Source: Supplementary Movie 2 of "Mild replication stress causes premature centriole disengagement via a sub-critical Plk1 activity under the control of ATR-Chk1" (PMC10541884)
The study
The authors use untransformed human retinal pigment epithelial cells (hTERT-RPE1) to ask how mild DNA replication stress affects the coordination of the centrosome cycle with the DNA cycle. They combine small-molecule inhibitors, protein depletion, expansion microscopy and live imaging.

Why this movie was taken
It is the Aphidicolin-only condition of a live-imaging series that also includes a DMSO control and Wee1 inhibitors with or without Aphidicolin. Aphidicolin inhibits DNA polymerase; the paper's standard mild dose is 400 nM for 16 h. The cells stably express EB3-GFP (green, used as the mitotic spindle marker) and H2B-mCherry (red, DNA). Single merged panel, widefield fluorescence, 60x objective. One image every 3 min; the printed clock reads hours:minutes, from 00:00 to 01:51 (38 frames). Playback 5 frames per second. Scale bar 5 µm. The methods state z-slices 2 µm apart; whether the frames are projections is not stated.

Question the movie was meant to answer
In an Aphidicolin-treated cell, how do the EB3-GFP and H2B-mCherry signals look and change over time?

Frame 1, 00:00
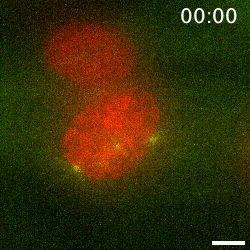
This human RPE1 cell carries two linked cycles: chromosomes replicate once, and each of its two centrosomes builds one daughter centriole that stays engaged with its mother. In late G2, Plk1 and Cdk1 drive centrosome maturation and the motor Eg5 helps push the centrosomes apart, so that mitosis starts with two spindle poles. Centrioles normally disengage only around mitotic exit. EB3-GFP binds growing microtubule plus ends, so it concentrates where nucleation is dense and marks microtubule-organizing centres indirectly; H2B-mCherry reports chromatin. Aphidicolin slows DNA polymerases, and the movie asks whether a cell under that stress still enters mitosis with two poles.

The central cell looks to be in late G2 or early prophase. Its chromatin is still confined to a rounded nucleus but is brighter and more mottled than in the smoother neighbouring nucleus, which suggests early condensation. Two EB3 foci sit at well-separated edges of the nucleus, about 12 µm apart, as expected of separated centrosomes, and no spindle has formed. A third, weaker focus overlies the nucleus between them. It could be an extra organizing centre, perhaps from a prematurely disengaged centriole, or just a local microtubule cluster; EB3 alone cannot show centrioles, so later frames must test whether it persists.

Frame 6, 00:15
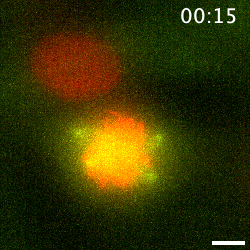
The cell enters mitosis with more than two microtubule-organizing centres. Four EB3 foci are visible from 00:03: three are grouped about 3 µm apart on one side of the nucleus and the fourth lies opposite, and by 00:06 all four have spread around it, at least 6 µm from each other. Such rapid spacing probably reflects Eg5 and nuclear-envelope motors pushing separate centres apart, so the earlier reading of two separated centrosomes plus a possible local cluster no longer holds.

The nuclear envelope probably breaks down between 00:09 and 00:12: EB3 floods the previously EB3-poor chromatin region, while the smooth nuclear outline gives way to ragged, condensed chromosomes. By 00:15 the chromosomes have contracted into a compact mass with strong EB3 over it, probably early spindle microtubules plus the soluble EB3 pool, with cell rounding adding some haze.

All four foci persist through this change. At 00:15 three lie outside the chromosomes, two of them on the same side about 6 µm apart, and the fourth overlies the chromosome edge. Four centres would fit two centriole pairs that disengaged before mitosis, each centriole able to nucleate, but EB3 cannot exclude centrosome amplification or a previous failed division.

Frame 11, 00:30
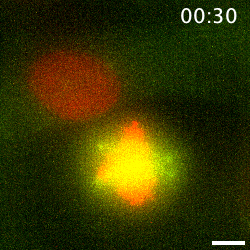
The cell is building a multipolar spindle while drawing two of its poles together. On one side of the chromosomes, the two EB3 foci close from about 6 µm apart at 00:15 to 3.3 µm at 00:21 and 2.6 µm at 00:30. Their signals blend into one broad EB3 region, but two peaks remain inside it, so the poles approach without merging. Minus-end motors probably act here: in RPE1 cells the kinesin-14 HSET draws even widely separated centrioles back together (PMC5474744). On the opposite side, the other two foci stay about 5 µm apart throughout and become easier to see as the second of them clears the chromosome edge.

The chromosomes record this geometry. Their rounded mass becomes a long plate with a side arm wedged between the two unmerged poles, as expected when kinetochores attach to microtubules from three pole directions and chromosomes settle between each pair. No chromatids have separated. The cell may still be satisfying its spindle checkpoint, and the unclustered pair could yet merge.

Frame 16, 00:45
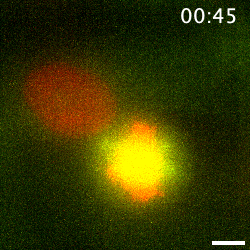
The cell is still held in a multipolar prometaphase, and its pole clustering reverses. The pair that had drawn together comes closest at 00:33, about 2.2 µm, with both foci still resolved, then moves apart to 2.7 µm at 00:39 and 3.5 µm by 00:42 to 00:45. These centrosomes were therefore probably held close by motors and shared microtubules rather than fused, though spindle tilt could also change their apparent spacing.

On the opposite side, both foci stay distinct and 5 to 5.5 µm apart until 00:39, but from 00:42 only one can be found. Without a visible approach beforehand, the missing pole more likely turned into the bright EB3 signal over the chromosomes, or out of focus, than merged.

The chromosome side arm flattens into a broader, more compact mass, fitting a rotating spindle or chromosomes being repositioned. No chromatids separate, more than 30 minutes after probable envelope breakdown. The DMSO control cell reaches anaphase about 20 minutes after breakdown, so unstable attachments are probably keeping the spindle checkpoint active here.

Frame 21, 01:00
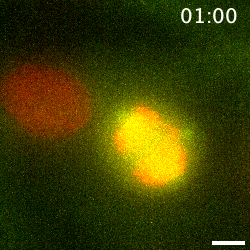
The cell enters anaphase with a mainly two-sided spindle that has not absorbed its extra pole. From 00:45 to 00:54 the formerly close pair comes fully apart: one member moves to the broad face of the chromosomes and joins an EB3 cap there, while its partner stays on the flank, again about 6 µm away. The remaining visible pole of the other pair moves into the cap on the opposite face. By 00:54 to 00:57 the chromosomes form a tilted plate between these two dominant caps.

The chromosomes then split along that axis between 00:57 and 01:00 into two masses about 6 µm apart, some 50 minutes after probable envelope breakdown against about 20 in the DMSO control cell. The checkpoint has therefore probably been satisfied, letting APC/C trigger cohesin cleavage by separase.

The split is lopsided: a cleft opens on one flank, while chromatin still joins the masses on the other, beside the flank pole. That pole may be pulling on merotelic or otherwise misattached chromosomes, although simply delayed separation or overlap in depth could look similar. The fourth pole is not resolved. EB3 over the chromosomes also drops abruptly, fitting spindle remodelling at anaphase, though cell flattening or a focus change could contribute.

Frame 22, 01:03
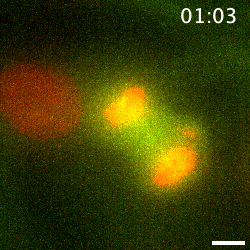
The cell drives its main chromosome sets apart in anaphase but leaves a small piece of chromatin behind. The two masses move from about 6 to 11 µm apart in 3 minutes, so kinetochore-microtubule shortening and spindle elongation are probably acting together. One set carries a compact EB3 focus, probably its main pole. EB3 now fills the gap between the sets, which fits growing microtubules in a central spindle, where cytokinesis will later be organized.

The chromatin that joined the masses on one flank has cleared, leaving a faint body about 2 µm across near one daughter set. It lies some 5 µm to the side of the spindle axis, where the flank pole was at 01:00. EB3 forms a diffuse bulge around it, with at most a faint focus just outside it. That position favours an incompletely clustered pole having pulled chromosomes aside; an ordinary laggard would more often lie between the sets. A broken or acentric fragment from under-replicated DNA remains possible: in Aphidicolin-treated RPE1 cells about half of lagging DNA was estimated to be mis-segregating whole chromosomes (PMC6687892). If the body stays separate, it could form a micronucleus.

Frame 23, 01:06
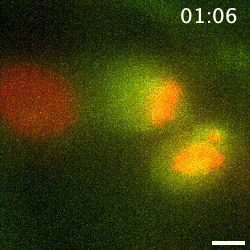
The cell appears to be cleaving, and the third pole shows itself again beside the small chromatin body. A compact EB3 focus now sits within about 1 µm of that body, on the side away from the main set, and the body is sharper, about 4 µm from that set's centre. A pole outside its own small group of chromosomes fits the idea that this pole drew them aside, which makes a fragment left behind without attachment less likely. The body may still rejoin the set or become a micronucleus.

The EB3 that filled the space between the chromosome sets at 01:03 has split into two territories with a dim zone between them, which fits an actomyosin furrow, set by RhoA signalling from the central spindle, having ingressed quickly. No compact midbody signal is visible. In the DMSO control, EB3 still bridges the two sets at a similar time after anaphase onset, so here the central spindle may be weak or out of focus, and completion of cytokinesis cannot be judged.

The chromosome sets stop separating and swing. Their centres go from about 11 to 10 µm apart, both shift toward the flank that held the third pole, and the plates are no longer parallel. The neighbouring nucleus barely moves in comparison, so this is not field drift; the daughters are probably pivoting as the furrow closes, perhaps unevenly.

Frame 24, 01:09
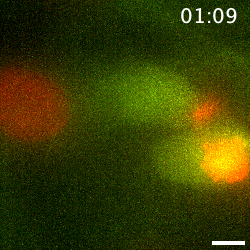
The two daughters keep reorganizing after apparent cleavage, and their chromatin travels further toward the flank that held the third pole. One set shifts about 4 µm, and the fainter chromatin in the other daughter lies some 6 µm from that daughter's previous set, while the neighbouring nucleus moves only about 1 µm the opposite way. This continues the earlier swing, probably driven by daughter pivoting and astral microtubule forces. EB3 stays in two territories, each trailing behind its chromatin.

The nearer set changes from a plate into a rounder mass about 7 µm across, through telophase compaction or rotation to a face-on view. A compact EB3 focus sits on its rim facing that flank, so the third pole has probably travelled with this daughter. EB3 remains strong over the set, so there is no sign yet of a sealed nucleus excluding EB3, though microtubules above or below could hide this.

The other daughter's chromatin is dim and blurred, most likely tilted out of focus rather than lost. The small body is no longer separate. The nearer set now covers more area, including the side where the body lay, so rejoining or being hidden by that set is the likelier reading, but micronucleus formation remains unresolved.

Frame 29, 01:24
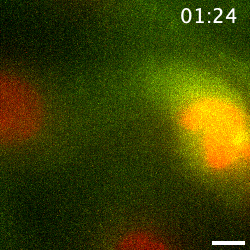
The two chromatin sets come back together after cleavage, so the separation of the daughters now looks less secure. The faint set sharpens into a bar by 01:12, supporting the view that it was out of focus. The centres close from about 8 µm at 01:09 to under 6 µm at 01:15; the sets abut by 01:18 and form one bent, lobed outline by 01:24. The dim zone between the EB3 territories also disappears, leaving one envelope around the chromatin. The daughters of the DMSO control cell also pivot after cleavage, but their chromatin stays 11 to 12 µm or more apart.

This could be furrow regression producing one binucleate or lobed-nucleus cell, perhaps because bridging chromatin or disorganized spindle poles destabilized cytokinesis. However, daughters rolling over each other would look similar in widefield, so separate compartments should be held only provisionally.

Two EB3-rich sites mark this stage. The compact focus on the nearer set's flank rim is clear again from 01:15 and comes to lie in a concavity of the joined chromatin; its likely continuity with the flank focus favours a retained pole. A broader patch passes from over the nearer set to the interface between the sets at 01:15 to 01:21, then blends in; it could be that daughter's main pole or midbody microtubules. EB3 stays strong over the chromatin, so a sealed, EB3-excluding nucleus is still not evident. The small body cannot be identified separately.

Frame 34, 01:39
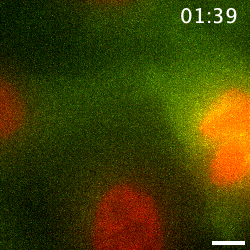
The cell is leaving mitosis: its chromatin rounds into two smooth lobes while its cytoplasm flattens. From 01:24 to 01:39 EB3 over the lobes falls faster than EB3 in the surrounding cytoplasm, from about 1.3 times to 1.1 times as bright. That is close to the ratio over this cell's intact nucleus before envelope breakdown, about 1.2, so it is the first reasonable sign of nuclear envelopes resealing and excluding EB3, although thinning of the rounded cell, which removes overlying haze, would add to the drop. EB3 also becomes fainter and reaches farther from the nuclei, probably as an interphase microtubule array fills respreading cytoplasm.

An EB3-richer strip persists in the cleft between the lobes from about 01:30, favouring two closely apposed nuclei over a single lobed one. No dim boundary divides the cytoplasm, so a binucleate cell after furrow regression remains plausible, but so do two daughters pressed together. The bright EB3 focus passes out of view after 01:27 as the nuclei move partly beyond the field, so neither its identity nor a micronucleus on the hidden side can be tested.

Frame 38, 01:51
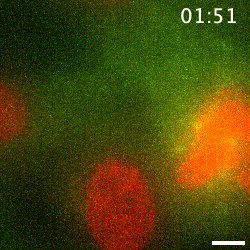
The cell continues its exit into interphase, respreading and rebuilding nuclei whose final number stays uncertain. EB3 over the chromatin falls to the level of the surrounding cytoplasm, supporting resealed envelopes, while cytoplasmic EB3 becomes dimmer and wider, as expected of an interphase microtubule array. EB3 also gathers at a steady spot on the near edge of the upper lobe from about 01:42, with a second, weaker spot near the cleft. These probably mark interphase organizing centres, much as EB3 foci settle beside the daughter nuclei in the DMSO control. The chromatin is still much brighter than in the other nuclei in view, so decondensation is probably incomplete. The lower lobe extends about 5 µm toward the neighbouring nucleus below it as cytoplasm spreads between them.

The EB3 strip between the lobes shrinks to a small patch on the far side, and H2B looks continuous along the near side. This weakens my preference for two apposed nuclei: one lobed nucleus or overlapping nuclei fit equally well. Another H2B body appears at the field edge by 01:48, across an EB3-rich gap; it could be a further lobe, a separate nucleus from uneven segregation, or another cell's nucleus.

No new cleavage is visible, so a binucleate outcome remains unproven. The clearer finding is multipolar entry, then incomplete clustering into a mainly bipolar anaphase; one cell cannot show that Aphidicolin caused it.

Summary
This RPE1 cell must give two centrosomes to two spindle poles and one chromosome set to each pole. EB3 marks growing microtubule ends, so it reports organizing centres only indirectly. The cell begins in late G2 or prophase with three EB3 foci at its nucleus; four are visible from 00:03 and spread around it by 00:06. The envelope probably breaks down at 00:09 to 00:12, and a multipolar spindle forms around the condensing chromosomes. Two foci close from about 6 to 2.2 µm by 00:33, probably through minus-end motors, but never merge, and they are 3.5 µm apart again by 00:42 to 00:45. By 00:54 one of them has joined a main EB3 cap while its partner stays on the flank as a third pole. Anaphase starts between 00:57 and 01:00, about 50 minutes after breakdown against about 20 in the DMSO control cell. At 01:03 the sets are about 11 µm apart and a small chromatin body lies beside one, where the third pole was; a compact EB3 focus sits beside it at 01:06. EB3 splits into two territories at 01:06, suggesting furrowing, yet the chromatin converges by 01:24. By 01:51 EB3 over the chromatin has dropped to the cytoplasmic level, consistent with envelopes resealing as the cell respreads; how many nuclei or cells result is unclear.

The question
The movie answers the question partly. EB3 changes from three, then four, perinuclear foci (00:00 to 00:12) to a strong multipolar spindle signal (00:15 to 00:45), two main caps plus a flank focus (00:54 to 01:00), a central-spindle-like band (01:03) and finally a dim, spread cytoplasmic signal (01:51). H2B changes from a mottled nucleus to a compact mass with a side arm (00:30), a plate, two separating sets with a small side body (01:03), then a lobed outline that smooths. Multipolar entry followed by mainly bipolar anaphase is fairly clear. The origin of the extra foci, the fate of the small body and the success of cytokinesis are not. The DMSO control cell shows two foci, a bipolar spindle and daughters that stay apart, but one cell of each cannot assign the differences to Aphidicolin. Earlier work on the same cell type does link 400 nM Aphidicolin to premature centriole disengagement, transient multipolar spindles and lagging DNA (PMC6687892). There median mitotic timing changed by no more than 3 minutes, so the long mitosis here probably reflects this cell's multipolarity rather than the drug in general.

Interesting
Pole clustering reverses: one pair nears 2.2 µm at 00:33, is 3.5 µm apart at 00:42 and about 6 µm apart at 00:54. Motors may hold these centrosomes together without fusing them. Confidence is fairly good that they separated, since one then occupies the flank through anaphase onset, though spindle tilt affects the distances. Three-dimensional imaging of centrin and γ-tubulin, with HSET inhibition, would test it.

The small chromatin body at 01:03 to 01:06 lies about 5 µm off the spindle axis, where the third pole was at 01:00, and that pole's EB3 focus is probably the one beside it at 01:06. A residual pole pulling misattached chromosomes aside is therefore the favoured reading, but an acentric fragment is not excluded. Live centromere and centriole markers, followed by FANCD2 and γH2AX staining, would distinguish these.

The chromatin sets reconverge from 01:09 to 01:24 after apparent cleavage, unlike in the control. Furrow regression could make a tetraploid cell carrying extra centrosomes, but daughters overlapping in depth fit too. Confidence in regression is low. A membrane marker, a midbody marker and a wider, longer recording would decide.

